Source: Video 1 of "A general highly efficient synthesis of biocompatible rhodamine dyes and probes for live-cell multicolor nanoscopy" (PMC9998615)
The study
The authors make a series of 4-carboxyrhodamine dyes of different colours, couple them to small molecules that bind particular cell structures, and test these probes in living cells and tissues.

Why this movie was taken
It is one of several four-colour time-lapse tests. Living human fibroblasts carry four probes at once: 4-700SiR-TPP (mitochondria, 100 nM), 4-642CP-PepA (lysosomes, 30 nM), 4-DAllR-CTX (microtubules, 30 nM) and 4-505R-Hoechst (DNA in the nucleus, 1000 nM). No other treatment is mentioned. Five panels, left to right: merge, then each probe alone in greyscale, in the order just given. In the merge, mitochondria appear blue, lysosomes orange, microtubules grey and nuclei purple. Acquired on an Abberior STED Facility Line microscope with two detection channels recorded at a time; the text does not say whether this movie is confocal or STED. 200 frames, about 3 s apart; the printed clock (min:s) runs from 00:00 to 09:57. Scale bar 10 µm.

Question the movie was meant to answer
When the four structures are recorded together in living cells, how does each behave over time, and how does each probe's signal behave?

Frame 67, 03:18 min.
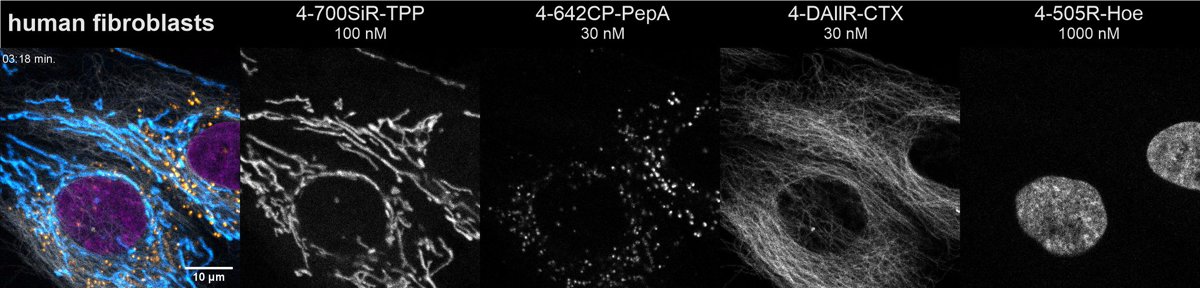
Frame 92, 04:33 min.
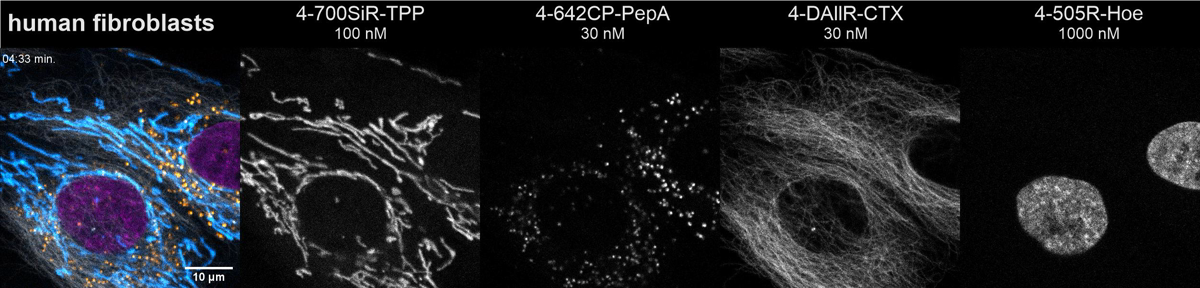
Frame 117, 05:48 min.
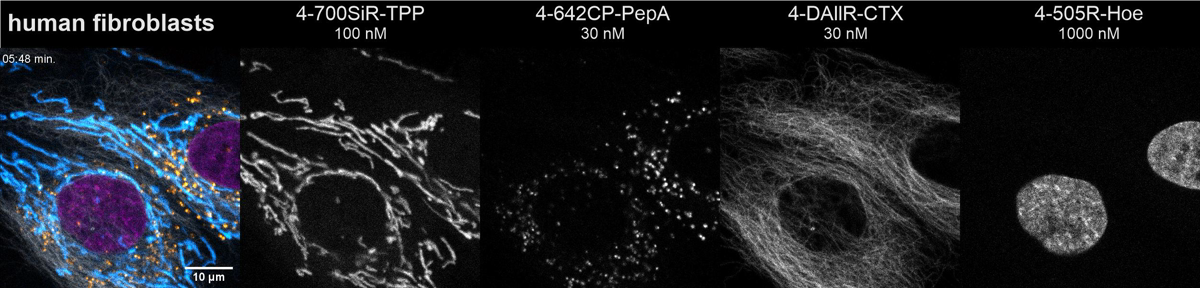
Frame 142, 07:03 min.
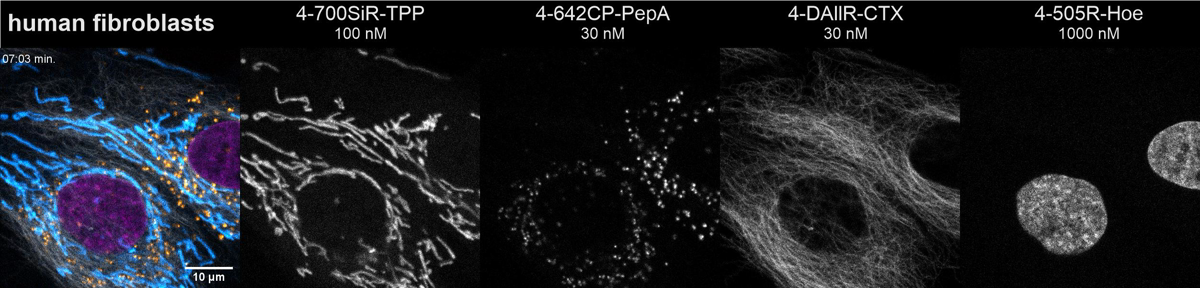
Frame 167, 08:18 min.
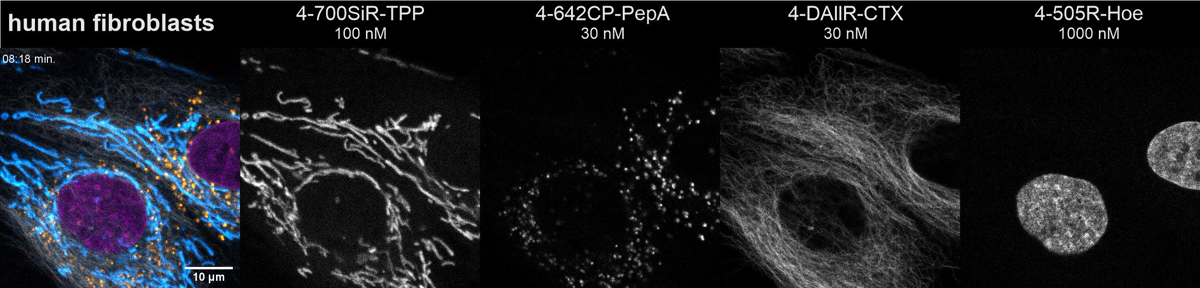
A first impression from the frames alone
The microtubule mesh over the nucleus thins and opens patches, beyond the general CTX fading. Seen: in frames 1-46 many distinct filaments cross the lower-left two thirds of the nuclear area. From about frame 63 a filament-poor patch opens beside the nuclear edge just past the paired spots and persists. By frames 154-200 only a faint remnant of the mesh is left. The notes measured nearly half the signal lost here against about 28% for the whole array. Known: photobleaching within one field should not favour thin filaments crossing a nucleus. Inference: the microtubules may slide off the nucleus, depolymerise or be remodelled, even with a taxane bound. A slow z drift, or the nucleus rising or tilting, could mimic this. Against pure defocus, the paired spots in the same area stay compact and single filaments around the patch remain sharp at mid-movie. If real, this is a rare local sign of microtubule turnover or movement under the probe.

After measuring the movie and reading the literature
Microtubules over nucleus fade mainly from focus shifts
In one nucleus of one movie, the microtubules crossing it fade faster than the rest mostly because the imaged slice shifts deeper into the nucleus; a small extra loss at the very end is unexplained.

Untested first: no z-stack exists, so the filaments cannot be looked for in a neighbouring plane. The case below rests on one nucleus in one movie.

Microtubules crossing that nucleus do become fainter than the surrounding array, which loses about a third of its signal while the nuclear area loses about half. But relative to the array there is no lasting mean loss for the first 110 frames, only a sawtooth of dips and recoveries. The steady fall, to 0.76, starts at about frame 106, not 63.

The DNA signal explains most of it. When Hoechst in this nucleus brightens, the microtubule signal over it dims: r = -0.98, and -0.94 without slow trends. All 30 of the 30 largest Hoechst steps had an opposite microtubule step. At frame 51 the microtubule ratio fell 17% in one 3 s interval and recovered by about frame 62. Filaments are unlikely to vanish and return like that; a section moving into the nucleus and back would do it. After frame 106 the nucleus also looks slightly larger and sharper-edged. At matched Hoechst level the early, middle and late ratios agree (0.265, 0.270, 0.269), and a fit to frames 1-105 predicts frames 121-150.

Several results go the other way. The last ten frames are lower than predicted (0.76 against 0.82), and frames 151-200 carry a 9% decline with time that Hoechst does not absorb. Hoechst may saturate near mid-nucleus, but that is untested. At the jumps nucleus 2 changes significantly, distant microtubules and lysosomes only borderline, and mitochondria not at all. Over nucleus 2, which carries little microtubule signal, the fast coupling has the opposite sign. So whether the stage or the nucleus moved is less certain than that the plane changed.

The patch beside the paired spots appears at the frame 51 jump but is still about 20% darker at matched Hoechst. Three of 50 control sites are as low, others gain as much, and the median is 1.01. Ordinary filament movement or imperfect matching suffices.

Across the other movies, movie 4 shows the coupling strongly, movie 2 weakly with the ratio rising, and movie 3 the reverse. No consistent thinning emerges.

The paper describes these confocal series as showing 'minimal bleaching'; passages and tables read do not mention the effect. Focal drift in time-lapse imaging is well known (PMC5943362). Seen: coupling, jumps, matched equality to frame 150. Inferred: Hoechst as depth gauge and the cause of the shift. Verdict: mainly a focal-plane artefact, with a small open remainder.

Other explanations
1. True sliding or depolymerisation of the mesh as main cause (about 0.05). For: the unexplained late 5-9%. Against: 10-17% losses in one 3 s step that recover; no time effect at matched Hoechst through frame 150.
2. Nucleus 1 itself rising or tilting, without stage movement (about 0.2). For: no significant response in mitochondria at jumps; nucleus 2 behaves differently from nucleus 1. Against: nucleus 2 responds in the same frames. Still a plane effect, not microtubule loss.
3. Local filament rearrangement at the patch, as a small addition (about 0.6). For: about 20% loss at matched Hoechst. Against it being special: 3 of 50 sites as low, others gain; focus matching is imperfect.
4. Preferential bleaching of thin filaments (<0.05). Against: no excess over 105 frames while the array lost 22%. A contribution to the late remainder is untested.
5. Hoechst crosstalk into CTX: wrong sign, rejected.

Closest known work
Nearest opened: PMC5943362 (passages): thermal drift and 3D cell motion prevent one focal plane serving a whole time-lapse, and active autofocus can err. Same: focal drift in live imaging. Differs: brightfield yeast, no microtubules. PMC12701065 (passages): taxane-based covalent tubulin probe, 500 s time-lapse; the passage read reports nothing about loss over the nucleus. PMC12697561 (search opening only): real perinuclear microtubule remodelling in fly embryos, a different system. Left as new: nothing beyond one unexplained late 5-9% in one nucleus.

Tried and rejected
Frozen or repeated frames: none, frame differences 6.3-7.7. Hoechst crosstalk: wrong sign. Patch as a unique site: 4 of 50 sites had a steeper time decline, 3 of 50 as low a matched ratio. Loss of CTX sharpness in the array: not found; high-pass contrast per intensity rose 12%, partly noise. My first claim that jumps show in all channels was withdrawn after a permutation test, as was '3 of 3 movies repeat'.

